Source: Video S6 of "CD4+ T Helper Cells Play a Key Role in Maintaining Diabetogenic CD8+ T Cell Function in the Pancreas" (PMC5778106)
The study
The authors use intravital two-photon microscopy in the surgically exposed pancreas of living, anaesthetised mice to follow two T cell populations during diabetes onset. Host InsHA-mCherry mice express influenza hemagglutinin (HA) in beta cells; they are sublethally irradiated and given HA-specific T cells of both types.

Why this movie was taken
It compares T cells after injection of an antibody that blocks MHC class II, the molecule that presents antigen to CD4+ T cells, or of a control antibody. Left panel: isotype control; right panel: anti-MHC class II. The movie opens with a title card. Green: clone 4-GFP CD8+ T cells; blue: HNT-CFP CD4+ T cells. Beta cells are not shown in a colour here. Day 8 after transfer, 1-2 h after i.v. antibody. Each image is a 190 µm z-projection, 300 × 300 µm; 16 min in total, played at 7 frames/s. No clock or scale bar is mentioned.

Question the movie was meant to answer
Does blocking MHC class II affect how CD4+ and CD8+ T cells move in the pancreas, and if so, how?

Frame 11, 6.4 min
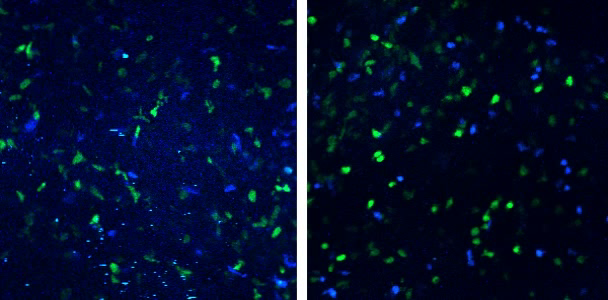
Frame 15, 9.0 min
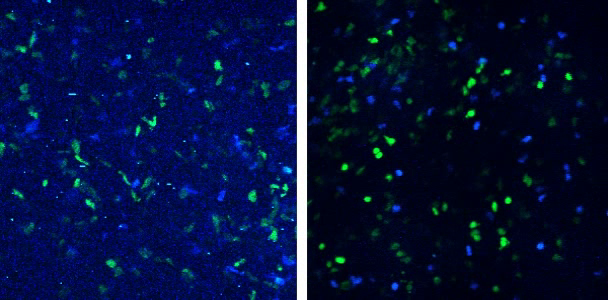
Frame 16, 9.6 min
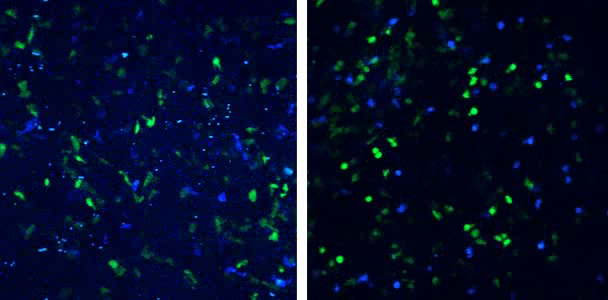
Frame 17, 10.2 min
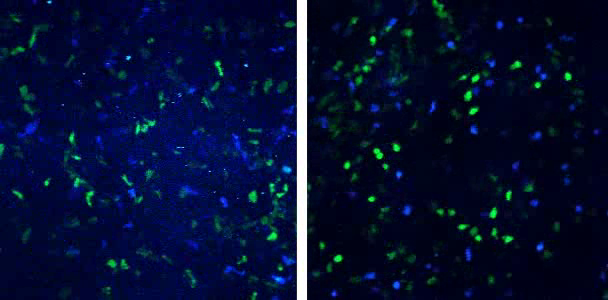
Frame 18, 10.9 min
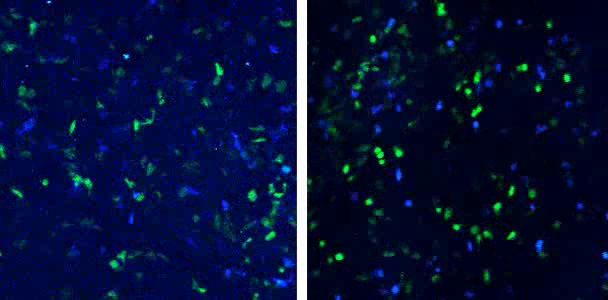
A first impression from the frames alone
Under class II block, some cells of both types glide on nearly straight paths for the whole recording. Followed by eye frame to frame, these three cells barely turn in 15 intervals. Net displacements are roughly 45 µm (CD8+), 70 µm (CD8+) and 65 µm (CD4+), so about 3-5 µm/min with path length close to net distance. The notes stressed stop-and-go movement and independent headings, but over the long scale these cells look persistent, and all three have a component toward the same side of the field. The CD8+ pair and single CD4+ cells hold their sites, so drift does not explain it. Inference: release may add directional persistence as well as speed, or the cells may follow a matrix, vessel or chemokine guide. A freely searching amoeboid T cell would be expected to turn more often.

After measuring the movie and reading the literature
Straight T cell paths, but control does too
Three T cells in the antibody-treated pancreas really do travel almost straight for about 15 minutes, but straight paths also occur in the control panel (9 of 67 tracks, against 19 of 63 under block) and in an untreated movie (39 of 84), so they are ordinary here and there is no good evidence that blocking MHC class II makes cells steer straighter.

Tests that cannot be run come first: this movie has no depth, collagen or vessel signal and one field per antibody, so neither a guide nor an antibody effect across animals can be shown.

The reader saw three T cells under anti-MHC class II move on nearly straight lines. That holds for 3 of 3 cells. After a ten-frame title card, 16 image frames remain, and each cell can be followed without a visible swap. Net displacements are 47, 70 and 65 µm, with three-frame straightness of 0.97, 0.98 and 0.92. Static neighbours move less than 10 µm. The cells do not glide evenly: one spends 40% of its steps below 3 µm.

The inference that release adds persistence is not supported. With the same tracking in both panels, 9 of 67 isotype tracks and 19 of 63 blocked tracks are straight and longer than 20 µm (p 0.032). That count favours the reader. But it mixes moving with steering. Among moving cells the counts are 9 of 27 and 19 of 41 (p 0.32), and straightness adjusted for speed does not differ in any of four tracker settings (p 0.30-0.96). Net displacement does (p 0.002). In untreated exocrine Video 5, 39 of 84 tracks are straight, so blockade is not required. Straight tracks are rare in two islet movies (6 of 62, 2 of 150), where detection was less reliable.

Against my reading, moving CD4+ cells lean straighter under block in every setting (8 of 15 against 2 of 10, p 0.21; lowest p 0.07), and 14 very straight movers exceed the 9.8 that a speed-binned random walk predicts (p 0.055). Untreated Video 5 shows a similar excess (p 0.050), and CD8+ movers show no difference (p 1.00). A small CD4+ effect remains possible.

The three cells' shared rightward component is not a field-wide heading. Video 5 has a weak shared axis without a shared direction (p 0.004), which suits guiding structures without showing them.

The source paper reports speed and arrest, and its Fig. 3A draws long straight tracks in control and treated mice alike; I found no straightness analysis, and its other figures add none. The same laboratory then reported, in the same mice at day 8, rather straight paths, superdiffusive motion near ballistic, ballistic motion along large vessels, following of matrix bundles and uniform headings. Other work finds that faster T cells turn less. The premise that a searching T cell should turn often is therefore wrong for this tissue. The paths are real and ordinary; what guides these three cells is untested.

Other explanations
1) Class II block adds persistence beyond speed (about 10%). For: 14 of 40 movers exceed straightness 0.9 against 9.8 expected from a speed-binned correlated random walk (p 0.055), and the CD4+ lean above. Against: untreated Video 5 gives a similar borderline excess (36 against 29.7, p 0.050); CD8+ movers show none (11 of 26 against 7 of 17, p 1.00), and the fastest CD8+ class was straighter in isotype (0.91 against 0.73, duplicates included). 2) Persistent random walk with no guide, plus picking of the straightest cells (overlaps the best explanation; about 40% that this alone suffices): isotype has 6 movers above 0.9 where 4.2 are expected (p 0.26); published speed-persistence coupling. 3) Chemokine gradient with a common heading (about 3%): no common direction here; uniform headings and a minor CXCR3 role in exocrine tissue in PMC5990596. 4) Drift or identity swaps for the three cells (under 3%): static cells hold within 10 µm and cells are continuous on sheets. Linking errors can affect the population counts, hence the four settings. 5) Carriage in blood: a few µm/min is too slow (established knowledge).

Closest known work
Nearest: PMC5990596 (opened), integrin beta1 in diabetogenic T cell migration. Same mice, same T cells, day 8: 'rather straight paths' in exocrine tissue, superdiffusive MSD tending to ballistic, fully ballistic motion near large vessels, following of ECM bundles, no common heading. Differs: perturbs integrins and CXCR3; a search for MHC found no class II blockade there. Left as new: only straightness under class II block, which is null here after speed adjustment. PMC7237209 (opened): faster T cells turn less; raising speed may raise straightness indirectly; other tissue and organism. PMC5778106 (source, opened): straight tracks plotted, not quantified. PMC5063845 (not opened, opening of the abstract only): review of interstitial T cell motility cues.

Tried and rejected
Nearest-neighbour tracking lost cell B. Phase-correlation drift failed on a software argument and was replaced by median steps. First population statistics counted some CD4+ cells again in green; duplicates were removed in a check (4 isotype, 6 block) and all comparisons rerun in a check with drift correction and four tracker settings. Isotype straight tracks then rose from 8 to 9 of 67; Video 5 fell from 40 to 39 of 84. An unbinned walk null gave a larger excess under block (0.36 against 0.21 above 0.9), which shrank with speed binning. Not run because the data lack it: 3D tracks, collagen or vessel overlay, replicate fields per antibody. Axial alignment is significant only in Video 5 (p 0.004); R2 under block is 0.37 on 19 tracks.

